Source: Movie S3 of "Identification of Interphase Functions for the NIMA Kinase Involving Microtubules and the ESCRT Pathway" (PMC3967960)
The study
The authors ask whether NIMA, a kinase known for its role in nuclei at mitosis, also acts outside mitosis. They combine genetics with live spinning-disc confocal imaging of tagged proteins in growing cells.

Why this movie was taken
It follows two tagged proteins together in a live cell (strain MG385). One is extra (ectopic) NIMA-GFP, expressed from the regulatable alcA promoter, in the related figure by germinating cells in glycerol. The other is EB1-CR, the microtubule plus-end binding protein EB1 tagged with the red fluorescent protein chRFP, which marks the plus ends of microtubules. The file is a single small panel of 10 frames showing green and red signal, presumably NIMA-GFP in green and EB1-CR in red; the caption does not state the colours. Frames are 11.5 s apart, for about 2 min in total. No clock is printed. A white bar is visible in the last frame; bars in the related figure are 5 µm, but the movie caption gives no length.

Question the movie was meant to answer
Where is ectopic NIMA-GFP in the cell relative to EB1-CR, and how does this relation behave over time?

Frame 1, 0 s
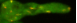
The cell is an *Aspergillus nidulans* germling: a swollen spore that has sent out a germ tube, which grows by adding membrane and wall at its tip. Cytoplasmic microtubules run along the tube as tracks for motor-driven cargo; in germlings of the related fungus *Neurospora*, EB1 comets travel both toward the tip and toward the spore (PMC3741187), so ends here may grow either way. EB1 binds the growing end of a microtubule and falls off the older lattice behind it, so each EB1-CR comet reports a plus end that is probably polymerising. NIMA is best known for driving entry into mitosis at the nucleus; the experiment asks whether extra NIMA-GFP also travels with these ends.

The cell looks to be in interphase: EB1-CR marks many scattered foci, several stretched along the germ tube, whereas in mitosis this fungus largely dismantles its cytoplasmic microtubules and builds a compact spindle. NIMA-GFP fills the cytoplasm, with no clear nuclear concentration; it is reduced in one dim zone in the spore and another in the basal tube, either of which could be a nucleus or a vacuole. NIMA-GFP is locally enriched at nearly all clear EB1-CR foci, including some at the spore cortex and along the tube's side. The match is uneven: at the tip EB1-CR is strong but NIMA-GFP barely exceeds the cytoplasmic pool, and a few small NIMA-GFP spots have little EB1-CR. One frame cannot show whether the two proteins move together.

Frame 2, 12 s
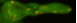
The microtubule plus ends are turning over quickly, and NIMA-GFP is redistributing with them. Within one interval most EB1-CR foci along the germ tube and inside the spore have changed place, as expected if microtubules are growing and shrinking. Many of the new foci again carry NIMA-GFP, including one at the tube's side near the spore, so the kinase probably binds these ends repeatedly rather than marking fixed sites. Just tipward along the same side, another EB1-CR focus carries almost no extra NIMA-GFP. Plus ends in fungi can grow a couple of micrometres or more in 11.5 s, so individual comets cannot be followed confidently across this gap.

At the NIMA-bearing side focus, NIMA-GFP lies slightly tipward of EB1-CR. This could be a real difference in binding position, or just comet movement if the channels were taken in sequence. EB1-CR remains at the tip, with only slightly more NIMA-GFP than before. A rounded NIMA-GFP spot at the edge of the dim body in the basal tube lacks EB1-CR. It could be NIMA off growing ends, perhaps at a spindle pole body if the dim body is a nucleus, or simply cytoplasm squeezed beside it. The cell shifted slightly as a whole, so tip growth cannot be judged.

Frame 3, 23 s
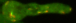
The germling's microtubules are still turning over, and NIMA-GFP keeps appearing where plus ends are now. Most EB1-CR foci along the tube have changed position again, and several, including a pair along one side of the mid-tube, carry clear NIMA-GFP. The tip focus persists with both proteins, probably because successive microtubules reach the apex, although one lingering end would look the same.

At the more tipward of that pair and at the focus just behind the apex, EB1-CR now lies tipward of NIMA-GFP, the reverse of the offset noted at 12 s. That weakens the case for a fixed order of binding; comet movement between channel exposures could contribute.

Inside the spore, a bright NIMA-GFP spot has appeared against branched EB1-CR signal. This may be several ends crossing, or NIMA at a microtubule-organising centre such as a spindle pole body; no nuclear marker can decide. The many EB1-CR foci elsewhere still argue against mitosis.

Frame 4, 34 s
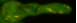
The transient association continues: microtubule ends are being replaced throughout the germling, and NIMA-GFP leaves old sites as it appears at new ones. The bright NIMA-GFP spot inside the spore has gone along with the branched EB1-CR signal beside it, and two foci carrying both proteins now lie nearby. That loss favours crossing or passing plus ends over a lasting NIMA site at a spindle pole body, though a structure leaving the focal plane would look the same.

At the apex, the strong shared focus has faded to a weak EB1-CR trace, while new foci lie along one flank just behind it. Microtubules that reached the tip may have stopped growing and lost EB1, with others now approaching along the cortex. On the opposite flank, the site behind the apex keeps both proteins from 23 s, so turnover is not equally fast everywhere. In mid-tube, both proteins share an oblique streak, either one long comet or two ends close together. A strong EB1-CR focus nearer the spore carries no NIMA-GFP above the cytoplasmic level, so loading still varies between ends, and the overlap elsewhere is not simply EB1-CR signal leaking into the NIMA channel.

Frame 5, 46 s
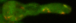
Plus ends are still being replaced along the tube, and NIMA-GFP is again found at the new set. In mid-tube the oblique streak has given way to an arch carrying both proteins, with EB1-CR strongest at its two feet and NIMA-GFP offset from it or along the arms. Two neighbouring comets converging on the same side of the tube would explain this, and so would one bent microtubule; the interval is too long to decide.

Just behind the apex, opposite flanks now differ: one holds a NIMA-GFP-rich streak where two foci lay before. On the other, the site that has carried both proteins since 23 s is now stronger in EB1-CR, with about half as much extra NIMA-GFP for its EB1-CR. The amount of kinase per end therefore varies, perhaps with how recently each end grew or bound NIMA. The apex itself keeps only a faint EB1-CR trace.

In the spore, the bright shared focus has gone, leaving several weaker, mostly EB1-CR-rich foci, so it too was transient or left the focal plane. Microtubules still look interphase.

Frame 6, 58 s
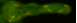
The germling's plus ends have turned over again, and NIMA-GFP has followed to the new set. The mid-tube arch is gone; two separate foci, one on each flank, now carry both proteins. That slightly favours two independent comets over one bent microtubule, although these foci may be unrelated to the arch. In the spore, where foci were mostly EB1-CR-rich, two near the rear cortex now carry strong NIMA-GFP, while a new focus at the tube's base is mainly EB1-CR.

Behind the apex, both flanks still hold streaks, with EB1-CR now toward the spore and NIMA-GFP toward the tip. The more tipward mid-tube streak shows the opposite order. The proteins may occupy slightly different zones on ends growing in opposite directions, but sequential exposures or overlapping comets could also produce this. Only faint EB1-CR spots lie at the apex, consistent with little stable end capture there at this moment.

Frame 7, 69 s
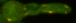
The germling's microtubule ends are still being remodelled, but more sites than usual keep both proteins from one frame to the next. At the spore's rear cortex, NIMA-GFP and EB1-CR remain together and EB1-CR has brightened, while the neighbouring NIMA-rich focus has gone. This could be one end held at the cortex or another arriving there.

In mid-tube, the two flanking foci have moved only slightly if they are the same ends: one toward the spore, the other toward the tip and cortex. At the first, EB1-CR lies on the side toward which the focus shifted, with NIMA-GFP behind, as expected if EB1 leads on a growing end. At the second the two proteins now overlap too closely to order, so support for that idea is slight, and sequential exposures or replacement comets remain possible. The tipward focus now ends a long streak carrying both proteins, perhaps a second comet following along the same cortical track.

Near the apex, one flank keeps its shared streak for a fourth frame, and a clear EB1-CR focus with some NIMA-GFP has appeared on the other. The EB1-CR-rich focus farther back on that side, present in some form since 23 s, has gone.

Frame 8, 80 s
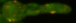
The germling's plus ends are still turning over, but the two mid-tube sites keep both proteins, each now a little farther tipward and by more than the cell itself moved. One had shifted toward the spore in the previous interval, so a single steadily growing end cannot explain it; a new comet on the same cortical track, or sliding of the microtubule, would. The other could be one end growing slowly. The EB1-leading idea at 69 s now looks weak: the first site has shifted tipward with EB1-CR still on its spore side, and at the second the two proteins overlap too closely to order. The offsets give no reliable binding order.

Near the apex, the shared flank foci have been replaced by a faint, EB1-CR-rich scatter across the tube, probably because those ends stopped growing or left focus. In the spore, the rear-cortex site is now NIMA-GFP-rich beside a more EB1-CR-rich neighbour, and a new focus with both proteins has appeared at the opposite cortex. The two foci at the tube's neck have gone, while a shared streak lies in the basal tube.

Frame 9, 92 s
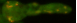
The germling's plus ends have turned over again, and NIMA-GFP has relocated with them. The two mid-tube sites that lasted several frames did not hold: one has vanished and the other has given way to a weaker streak nearer the spore. They were therefore not fixed NIMA docks. Three compact foci carrying both proteins now lie tipward, one near the tube's midline and two on opposite flanks behind the apex. Some could be the former mid-tube ends grown forward, but newly arriving comets would look the same. None sits at the very tip.

In the spore, the rear cortex carries both proteins for a fourth frame, with a NIMA-GFP-rich streak beside an EB1-CR-rich end. Successive ends may keep reaching this site, or one may linger. Across the spore, new EB1-CR-rich foci and a short streak carry less NIMA-GFP, so kinase loading still differs between ends. The shared streak in the basal tube also persists, while a fainter shared focus has appeared on the opposite flank.

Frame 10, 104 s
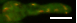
The germling ends the sequence with its plus ends still being remodelled and NIMA-GFP enriched at every clear EB1-CR focus, though unequally. At the spore's rear cortex, the NIMA-rich signal has given way to a thin streak that is mostly EB1-CR, so the kinase was not permanently docked there. A bright new focus elsewhere on the rear cortex carries both proteins. In the basal tube, the faint shared focus beside the dim body has sharpened into one of the strongest shared foci in the cell. The opposite streak has faded, and an EB1-CR-rich focus with NIMA-GFP trailing on its spore side lies farther tipward. In mid-tube, the weak streak has been replaced by a compact focus clearly carrying both proteins.

The three tipward sites remain near their 92 s positions: the midline focus has lost some NIMA-GFP and lies slightly closer to the spore, and one flank focus is now an oblique streak with both proteins. These could be paused or slow ends, or successive comets.

Over the ten frames, ectopic NIMA-GFP repeatedly but unevenly joins EB1-CR at changing sites in an apparently interphase cell. That supports transient plus-end association outside mitosis, but tests neither direct binding nor function.

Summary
In this germling, microtubules probe the cytoplasm by growing and shrinking, and EB1-CR marks the ends likely to be growing. From 0 to 104 s, scattered EB1-CR foci and the absence of an evident compact spindle suggest interphase, although no nuclear marker confirms it. Ectopic NIMA-GFP fills the cytoplasm and is enriched at most EB1-CR foci. A dim body in the basal tube, a nucleus or vacuole, stays in place and holds less of both proteins than the cytoplasm. Most foci changed place between frames (12–58 s), and NIMA-GFP left old sites and appeared at new ones, probably by repeated binding and release from a soluble pool. The apex held EB1-CR at 0–23 s, with NIMA-GFP clearly above the pool only at 23 s; by 34 s only weak EB1-CR remained, and later foci lay mainly behind the apex. Some regions kept both proteins longer: the two flanks behind the apex (23–58 s and 34–69 s), two mid-tube sites (58–80 s) and the spore's rear cortex (58–92 s, then mostly EB1-CR). New shared foci were still appearing at the end.

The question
Largely answered for location, partly for behaviour. Ectopic NIMA-GFP is diffuse in the cytoplasm and enriched above background at about 80 of 99 EB1-CR foci over the ten frames. Its pattern matches EB1-CR in the same frame (correlation 0.59–0.73), much less one frame earlier or later (about 0.3), and hardly at all 34 s or more apart (0.08). NIMA-GFP therefore follows the current set of ends. Bright EB1-CR foci without extra NIMA-GFP (34 s) argue against simple signal leakage between channels. Amounts are unequal: some foci are mainly EB1-CR (34, 58 s), and a few NIMA-GFP spots lack clear EB1-CR (0, 12 s). The 11.5 s gaps prevent confident tracking of single ends, so co-migration on one growing end is not shown here; in the paper's Movie S2, imaged every 5.8 s, NIMA-GFP comets alone can be followed for up to about a minute, both toward the tip and toward the spore. Offsets changed direction or were too small to order, giving no reliable binding order. Direct binding, function and behaviour at native NIMA levels are untested.

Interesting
1. NIMA-GFP loading differs between EB1-CR foci in the same frame (34, 46, 58 s). It could depend on growth state or end age. The variation is fairly certain, its cause is not. The cytoplasmic NIMA-GFP pool dims by about a third over the movie while EB1-CR hardly changes, probably bleaching, but foci remain clearly above that pool to the end. Simultaneous two-channel imaging at about 1 s intervals could relate loading to growth and shrinkage. Deleting EB1 would test whether NIMA needs it.

2. Some cortical regions keep both proteins over three or four frames: the spore's rear cortex (58–92 s) and the flanks behind the apex (23–69 s). Ends could pause there, or successive ends could follow one track. Confidence is moderate for recurrence, low for capture. Faster imaging with labelled tubulin would distinguish them.

3. The shared apical focus disappears after 23 s. Delivery of NIMA to the tip by microtubules could be intermittent and might affect polarity, but one event in one cell is weak evidence. Longer movies with a tip-growth marker, with and without NIMA activity, would test this.

